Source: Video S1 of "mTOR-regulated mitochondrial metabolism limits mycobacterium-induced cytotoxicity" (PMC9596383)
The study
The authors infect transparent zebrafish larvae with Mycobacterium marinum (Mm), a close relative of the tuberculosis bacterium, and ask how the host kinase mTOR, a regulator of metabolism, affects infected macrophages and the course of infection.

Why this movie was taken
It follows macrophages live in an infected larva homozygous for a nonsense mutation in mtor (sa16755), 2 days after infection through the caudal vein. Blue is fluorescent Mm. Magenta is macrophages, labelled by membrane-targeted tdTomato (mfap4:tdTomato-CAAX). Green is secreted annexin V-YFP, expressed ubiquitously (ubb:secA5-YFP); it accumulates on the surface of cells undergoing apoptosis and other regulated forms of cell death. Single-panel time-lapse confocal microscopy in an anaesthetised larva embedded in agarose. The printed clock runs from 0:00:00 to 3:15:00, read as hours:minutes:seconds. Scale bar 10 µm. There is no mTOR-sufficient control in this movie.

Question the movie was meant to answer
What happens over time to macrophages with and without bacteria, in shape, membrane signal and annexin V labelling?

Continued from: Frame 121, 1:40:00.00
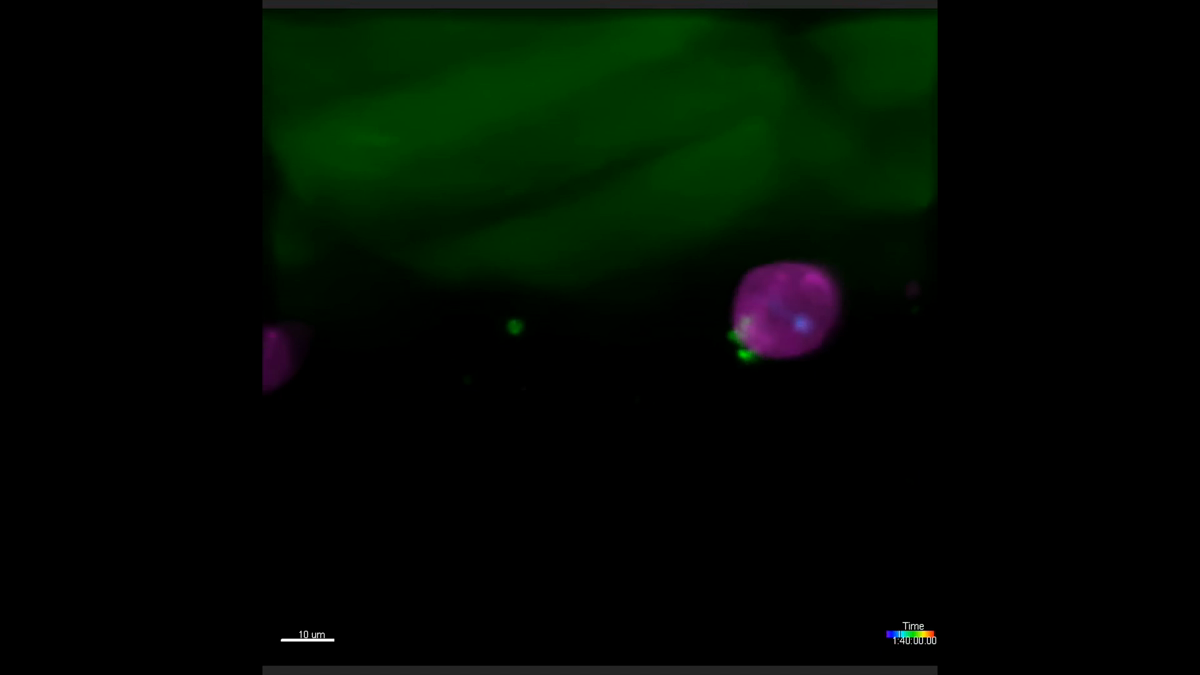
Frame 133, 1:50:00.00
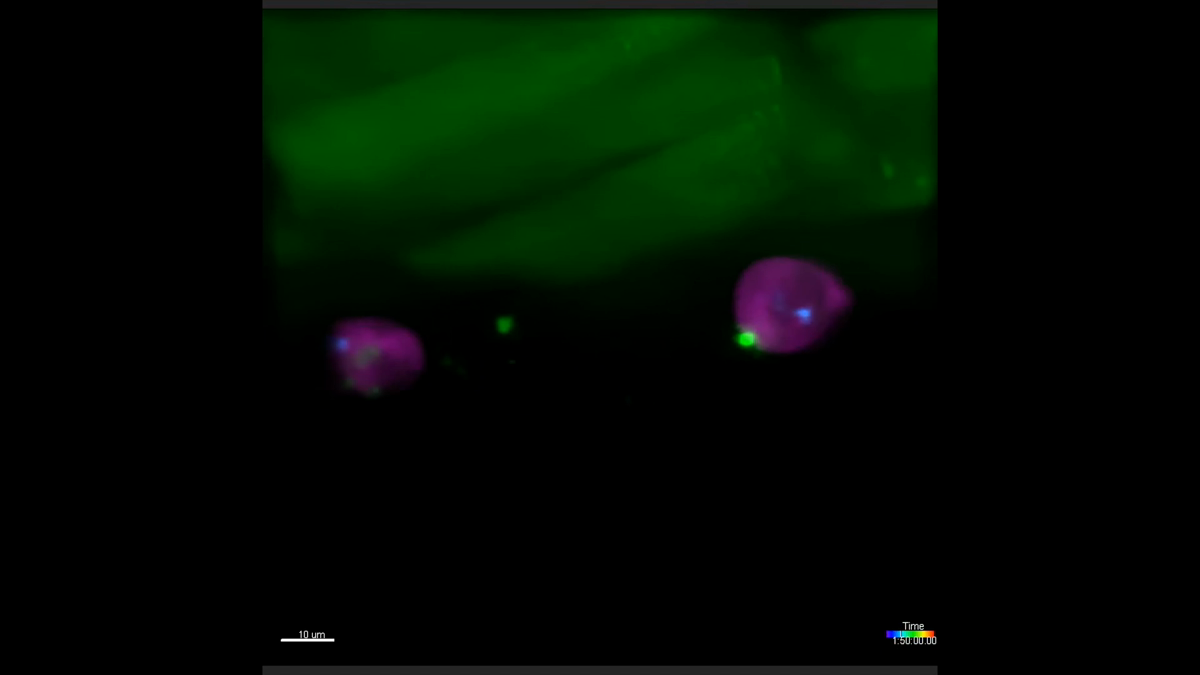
A macrophage carrying Mm now crawls in from where the other cell was leaving, so an infected macrophage in this mutant can still migrate. At 1:45 it sends a dim process about 16 µm ahead. By 1:50 its body has advanced about as far and occupies that space, so the process was probably a leading pseudopod. At 1:45 the cell also carries a bright annexin V patch about 5 µm wide behind this process. Within five minutes the patch is dimmer and less than half as large, with puncta along the lower edge and no outline around the membrane. A load that shrinks this fast in a crawling cell is probably debris being broken up or turned out of plane, not lasting phosphatidylserine exposure. Mm sits at the rear. The cell may be a newcomer, but the faint Mm streak seen in the lower cell at 55 minutes makes the same cell returning plausible.

The first infected macrophage ends its rounded pause by extending a short point opposite its annexin V, which tightens into one spot. Both fit renewed polarity in a living cell. Its tdTomato-poor region looks rounder, like a vacuole or nucleus. Brighter Mm there, and new annexin V specks in muscle, could reflect a small depth shift.

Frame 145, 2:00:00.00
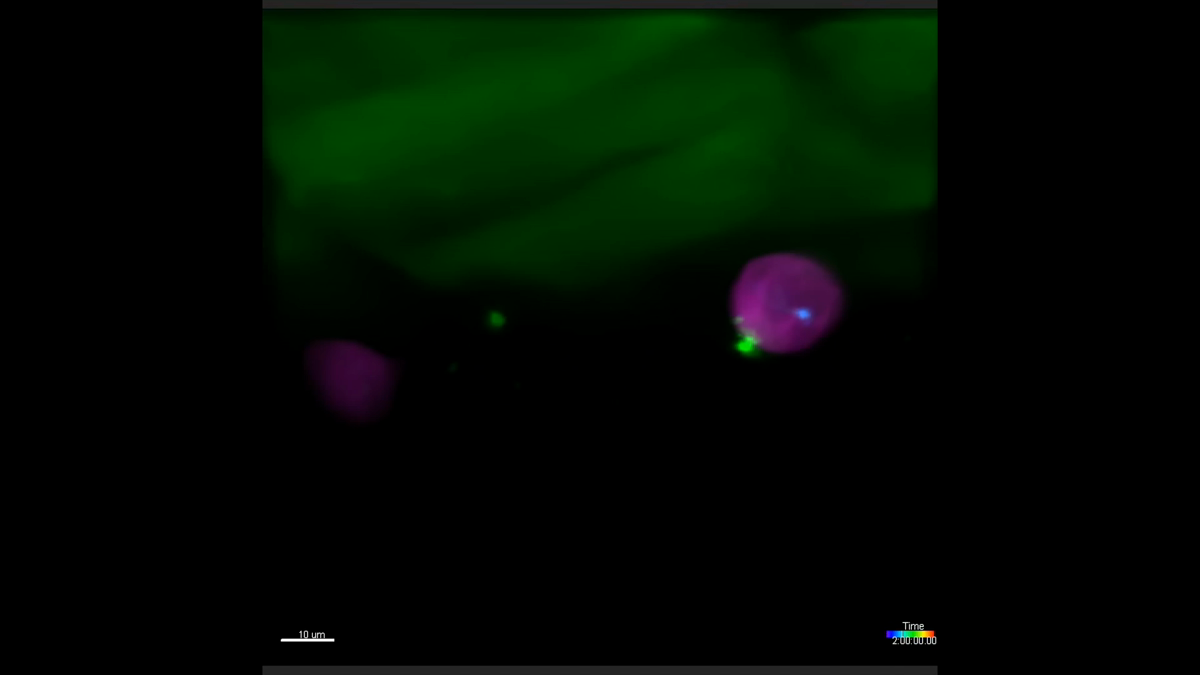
The migrating infected macrophage reverses direction, showing that it can still repolarise. At 1:55 it sends a dim process back toward the side it came from, and by 2:00 its body has shifted about 7 µm that way. Its annexin V puncta and Mm first rearrange, then vanish as its tdTomato dims and blurs. The anchored cell stays bright, so the crawler has probably moved deeper or shallower rather than lost bacteria; membrane loss or a cell swap is possible, but no annexin V outline suggests death. An infected macrophage can thus look free of Mm for five minutes or more, simply by its depth.

The anchored macrophage withdraws its point by 1:55, so its renewed polarity was brief. It is again nearly spherical, about 20 µm across, without clear swelling. Its annexin V spreads from one spot into a loose cluster on the same edge, still fitting attached debris. A curved tdTomato line beside the tdTomato-poor region may be a membrane fold or vacuole border. Mm stays compact.

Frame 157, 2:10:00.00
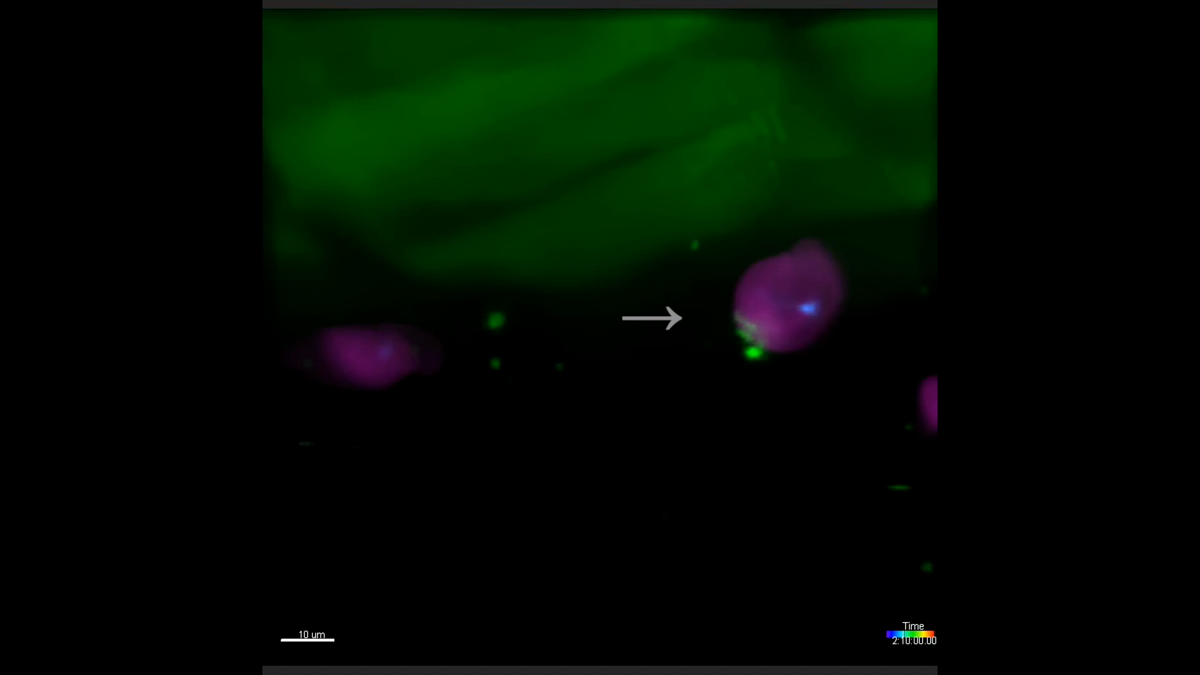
The anchored infected macrophage is alive and protrusive again. By 2:05 it pushes out a point about 5 µm long, opposite its annexin V. Five minutes later this has given way to a broader bulge facing the muscle, so the cell keeps remodelling without crawling. Its annexin V breaks into beads, then becomes one bright spot with a fainter streaked patch beside it, over the tdTomato-positive edge. This still fits attached debris, but the patch could be early local phosphatidylserine exposure; the rest of the membrane is unlabelled. Mm stays compact.

The other infected macrophage regains tdTomato brightness and faint Mm by 2:05, supporting a depth shift over bacterial or membrane loss. It moves about 6 µm back, then stretches, with a dim lobe reaching toward the free particles, probably a pseudopod.

A macrophage without visible Mm enters beyond the anchored cell by 2:10. New small annexin V particles appear, some displaced and streaked, probably drifting debris rather than pieces of these intact cells.

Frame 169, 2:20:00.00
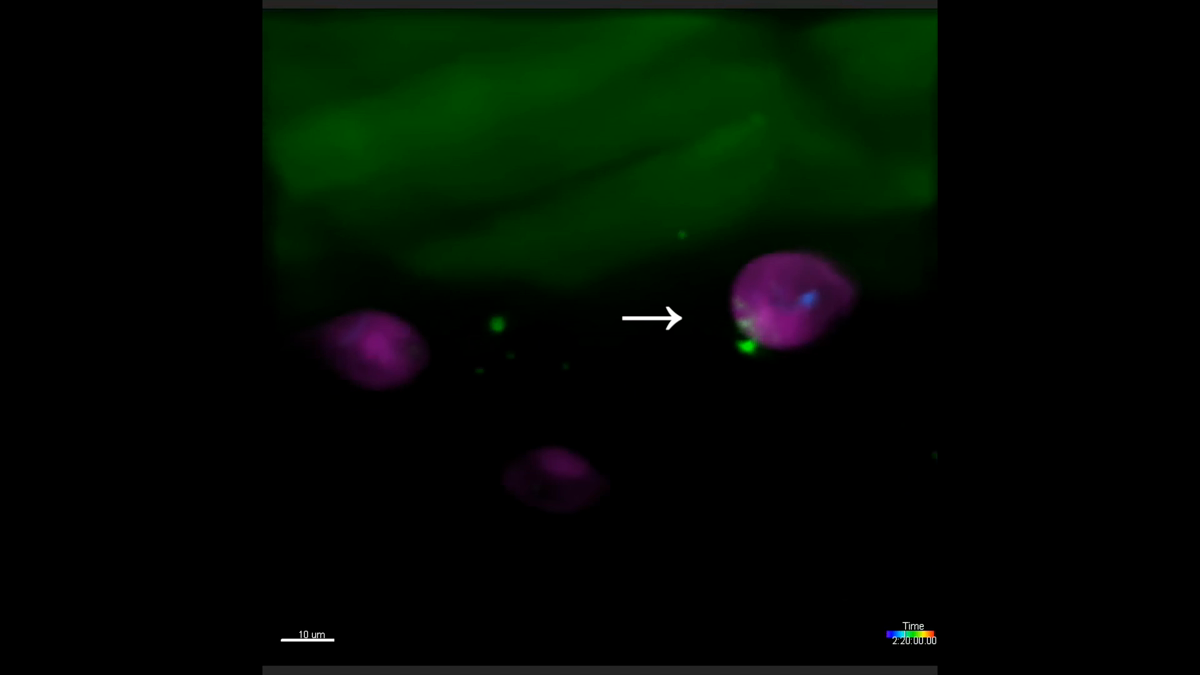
The anchored infected macrophage still rebuilds its cortex, without signs of dying. Its muscle-facing bulge broadens into a blunt corner by 2:15. By 2:20 this has flattened and a short point extends from the neighbouring side, away from the annexin V, as expected if actin-driven protrusion keeps switching sites. The bright annexin V spot persists at the opposite edge, while the streaked patch becomes a short row of beads over the tdTomato-positive membrane. Its failure to spread in ten minutes weakens the case for early phosphatidylserine exposure, though local exposure remains possible. Mm stays compact.

The other infected macrophage withdraws its lobe without reaching the free particles, rounds up by 2:15, then draws into a teardrop tapering away from them. Its Mm is barely visible, probably because of depth.

The newcomer moves further in by 2:15, showing an annexin V punctum, then is gone by 2:20. A dim macrophage without visible Mm or annexin V appears about 70 µm away, too far for ordinary crawling in five minutes, so it is probably a different cell entering the plane.

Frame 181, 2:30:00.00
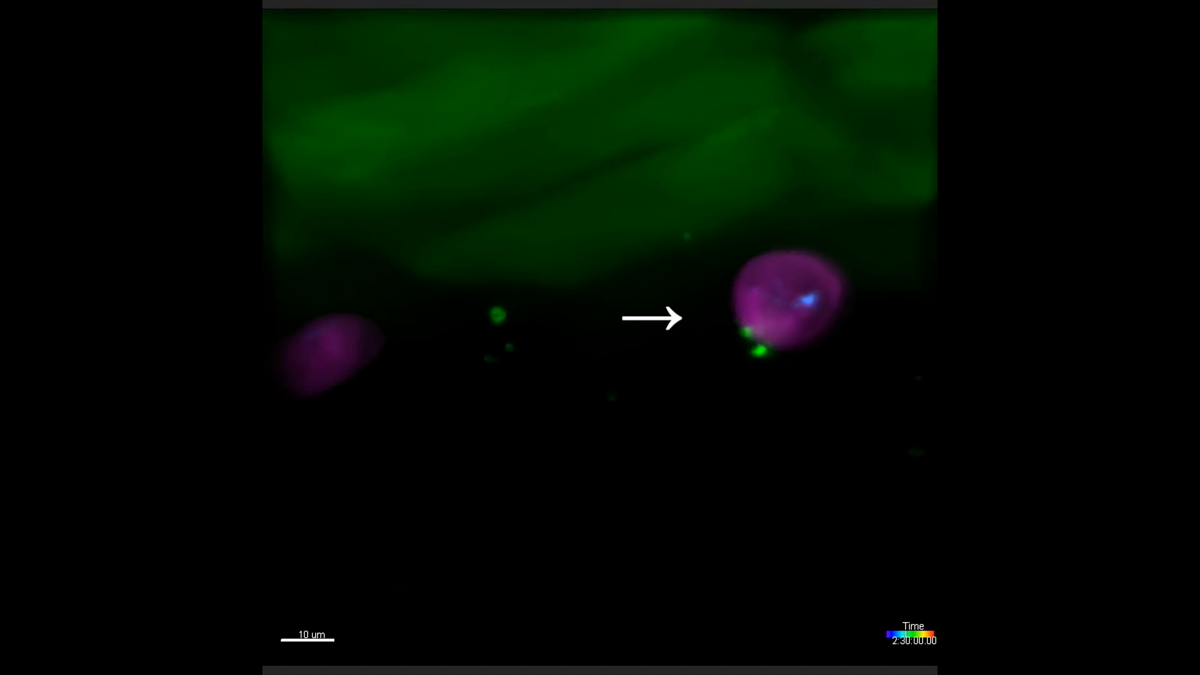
The migrating infected macrophage crawls further from the free debris, about 9 µm in ten minutes, mostly after 2:25. At 2:25 it is stretched, with Mm near its leading end and a short tdTomato-positive process trailing toward the particles. By 2:30 that process is gone and the body has moved on, as when myosin contraction retracts a cell's rear, though it could be an abandoned probe. Annexin V puncta appear along its lower edge at 2:25, then vanish as tdTomato dims, probably through a depth shift.

The anchored macrophage withdraws its point and is again nearly round, about 20 µm across and not swollen. Its row of annexin V beads contracts to two compact spots that shift slightly along the same edge, further weakening the case for fixed phosphatidylserine exposure. Mm is brighter but no larger.

The large free particle, still uncollected, now looks ring-like, suggesting a membrane-bounded apoptotic body labelled on its surface. The dim macrophage had disappeared by 2:25, probably by leaving the plane.

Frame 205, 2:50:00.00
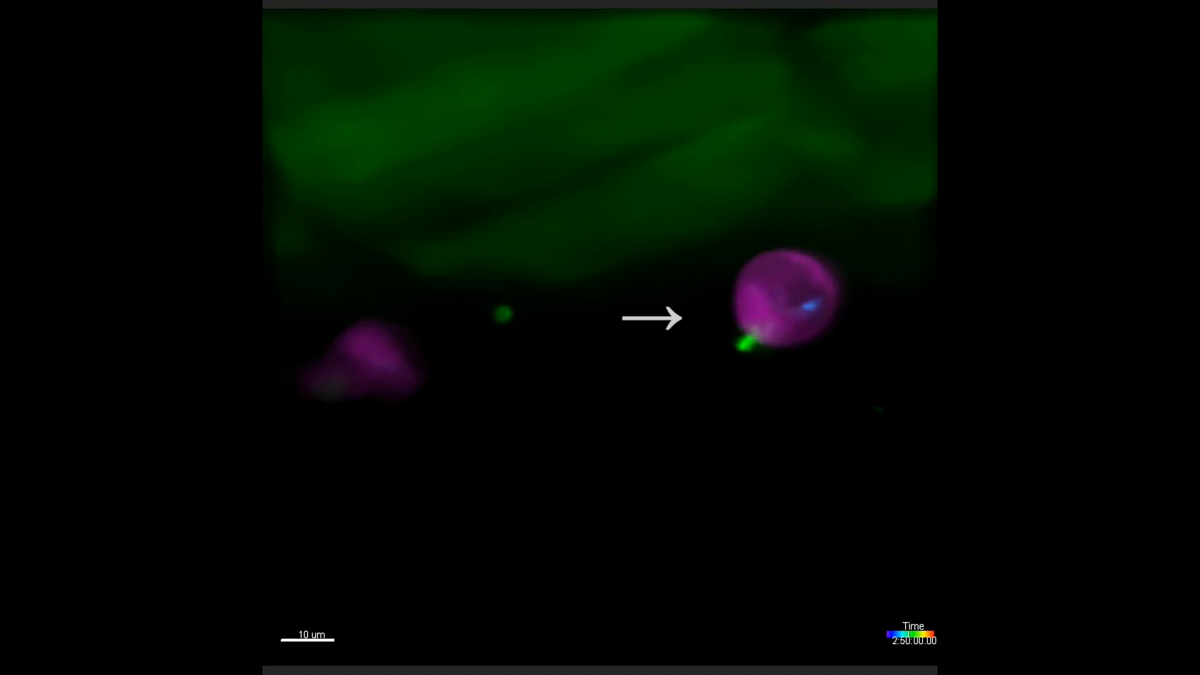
The mobile infected macrophage reverses again and creeps back about 8 µm toward the free debris, so it keeps repolarising. At 2:35 it points a short, dim process toward the debris, withdraws it by 2:40, then by 2:50 has a broad front and a dim lobe behind, probably a rear not yet retracted. Its Mm reappears as a faint streak, probably as the cell reorients in depth. A weak, diffuse annexin V patch overlies the trailing lobe, probably out-of-focus debris; local phosphatidylserine exposure is possible, but the cell is not outlined.

The anchored macrophage stays round for the whole 20 minutes, about 20 µm across. Its tdTomato stays strong, fluctuating only about as much as it has all along, and annexin V covers a steady 6–7% of its area, so nothing here marks it as dying; this looks like another high-tension pause. Its two annexin V spots merge by 2:50 into one short streak projecting beyond the edge, again fitting attached debris. Mm does not clearly grow.

The large particle remains uncollected. Its small neighbours fade without a macrophage reaching them, so they probably drifted out of plane.

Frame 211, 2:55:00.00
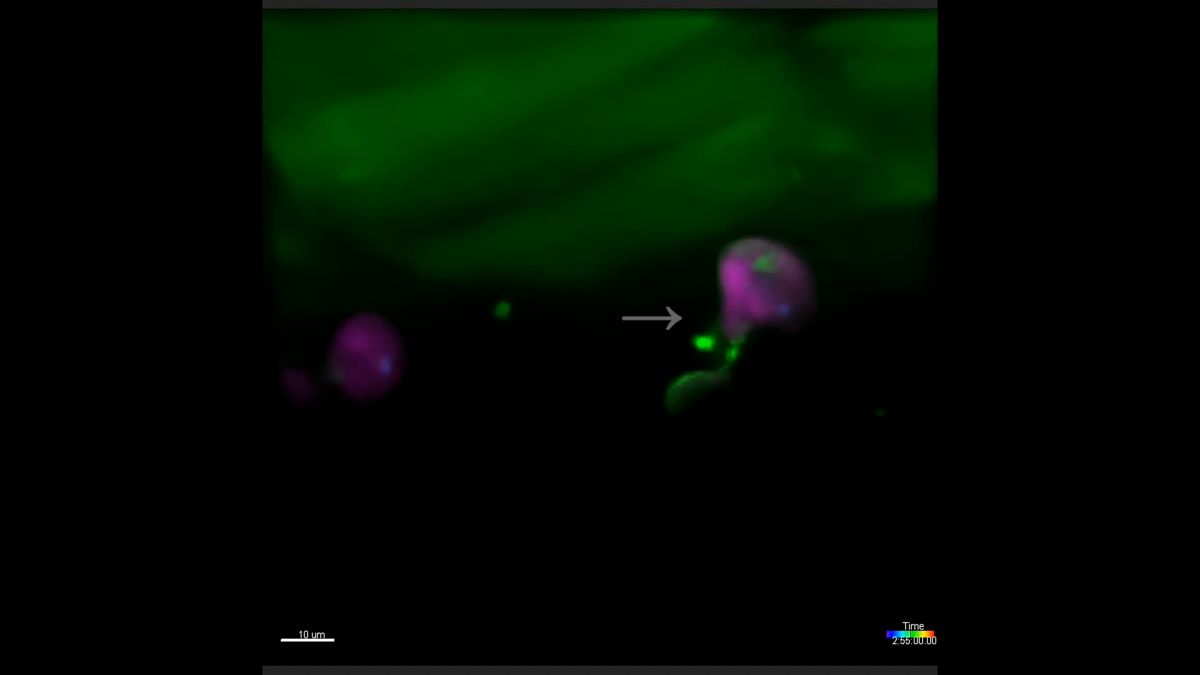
The anchored infected macrophage now appears to be dying. Within five minutes, annexin V coverage of its body rises from about 6% to nearly 30%, as a hazy cap over the muscle-facing surface with a brighter patch on the body. The cap lies on the far side from the old annexin V pole, so this is new labelling rather than spread from that spot: phosphatidylserine is probably newly exposed, or the membrane breached. The cell buckles into a mushroom shape and contracts, its projected area falling about 15%. From its former annexin V pole runs a beaded strand ending in a curved sheet about 12 µm across, annexin V-positive but with little tdTomato, and the old bright spot now stands a few micrometres clear of the body beside the strand. The sheet is probably membrane pulled or shed from the cell, though a neighbour's remains are possible. About three quarters of the tdTomato persists, so complete lysis is not shown. Labelling plus contraction would suit apoptosis, but early lytic death remains possible. Mm is dimmer but still with the body. The preceding round pause gave no visible warning at this five-minute sampling.

The mobile infected macrophage rounds up without an annexin V outline, its Mm clearer. A small tdTomato piece now lies apart behind it, perhaps the trailing lobe pinched off or tethered out of plane.

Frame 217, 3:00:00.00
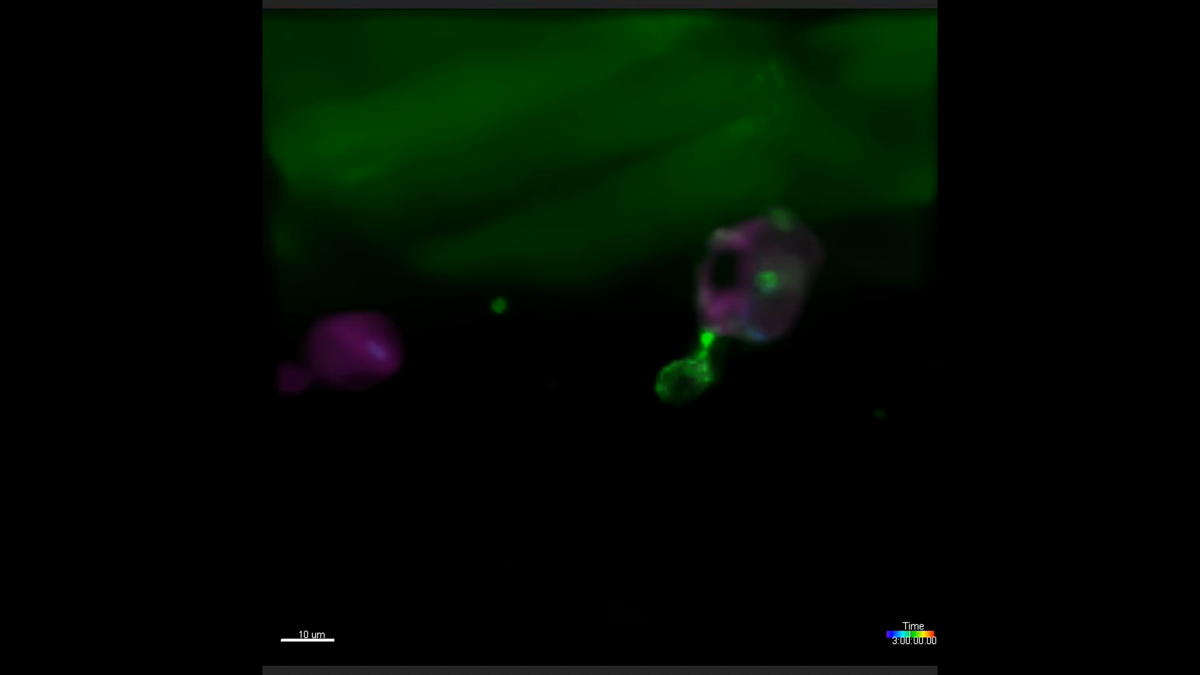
The anchored infected macrophage is now swelling and losing membrane, so its death has turned lytic. Within five minutes its body grows from about 19 to 23 µm in mean diameter, beyond the 20 µm it measured before buckling. Its summed tdTomato is now about 40% below the 2:50 level, leaving an uneven rim and patches, and a dark, rounded space about 8 µm long opens inside, probably a swollen vacuole. As tdTomato is membrane-anchored, its dimming suggests membrane shed or damaged. Annexin V is patchy along the rim, with haze and a small ring over the body, perhaps reaching inner membranes through a breach. Failing ion and water control would explain the swelling, but its cause is not shown. Annexin V before lysis does not settle the pathway: necroptotic cells also expose phosphatidylserine before permeabilising [PMC5501695], while in mTOR-deficient zebrafish macrophages caspase-3/7 activation preceded membrane loss [PMC12893048]. Apoptosis followed by secondary lysis is therefore a leading explanation here.

The curved sheet now appears as a beaded annexin V-positive vesicle about 10 µm across, tethered at a bright bead where the old annexin V spot lay, so it is probably a large bleb. Mm dims and spreads from a spot into an arc that stays with the corpse.

The mobile infected macrophage stretches but keeps its tdTomato and gains no annexin V. Its separate piece touches it again, so a tether is possible, but so is a neighbour's edge.

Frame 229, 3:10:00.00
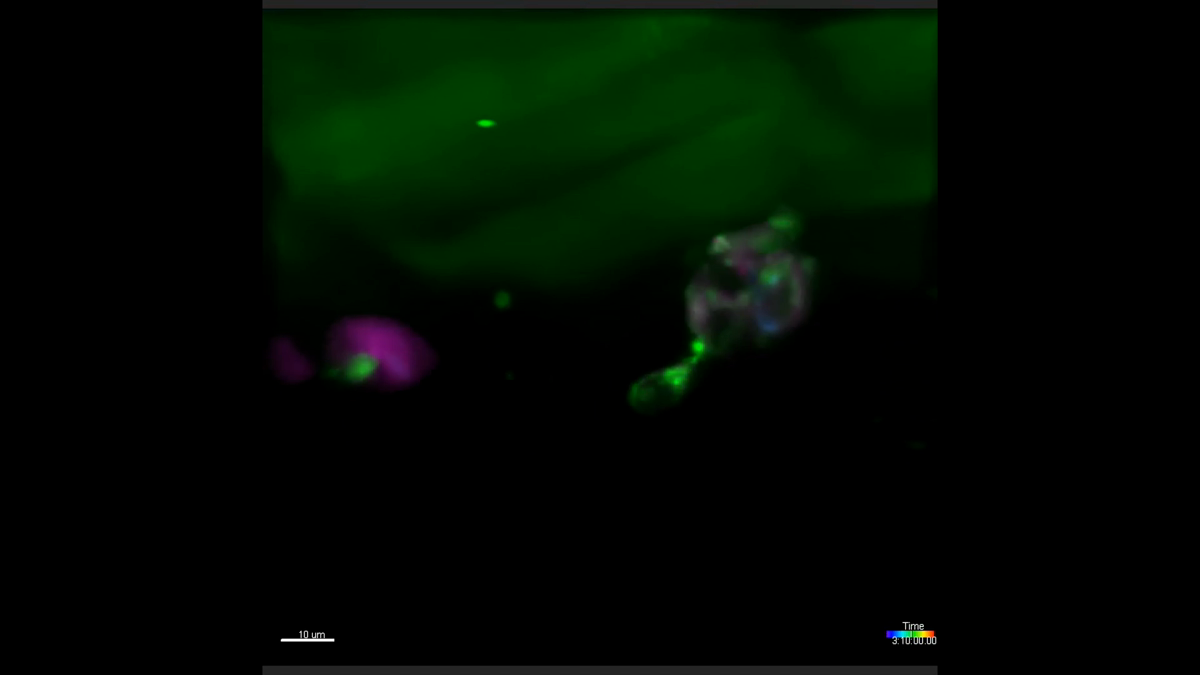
The anchored infected macrophage has now lysed, leaving a lacy remnant about 25 µm across, so swelling has given way to partial collapse. By 3:05 its rim is ragged and the dark space has merged with the edge. At 3:10 thin strands of membrane separate several empty spaces. Its weak remaining tdTomato now largely overlaps annexin V, as expected if the ruptured membrane exposes its inner leaflet and internal membranes to the secreted probe. Rupture is clear, but the same end could follow primary necrosis or apoptosis with secondary lysis. The tethered vesicle stretches to about 15 µm and shifts about 3 µm away. Mm lies in several faint pieces around an oval compartment about 8 µm across; the bacteria may have dispersed within the corpse, but none is seen escaping.

The mobile infected macrophage moves about 5 µm toward the free debris with strong tdTomato. At 3:05 an intensely labelled annexin V patch about 7 µm wide sits near its rear, then by 3:10 it is smaller and dimmer in a tdTomato-poor notch. The similar patch this cell, or its predecessor there, carried at 1:45 faded without harm, so captured debris is likely; after the anchored cell's fate, early local phosphatidylserine exposure cannot be dismissed. By 3:10 the small tdTomato piece again lies clear of it, so it is probably a detached fragment or another macrophage's edge.

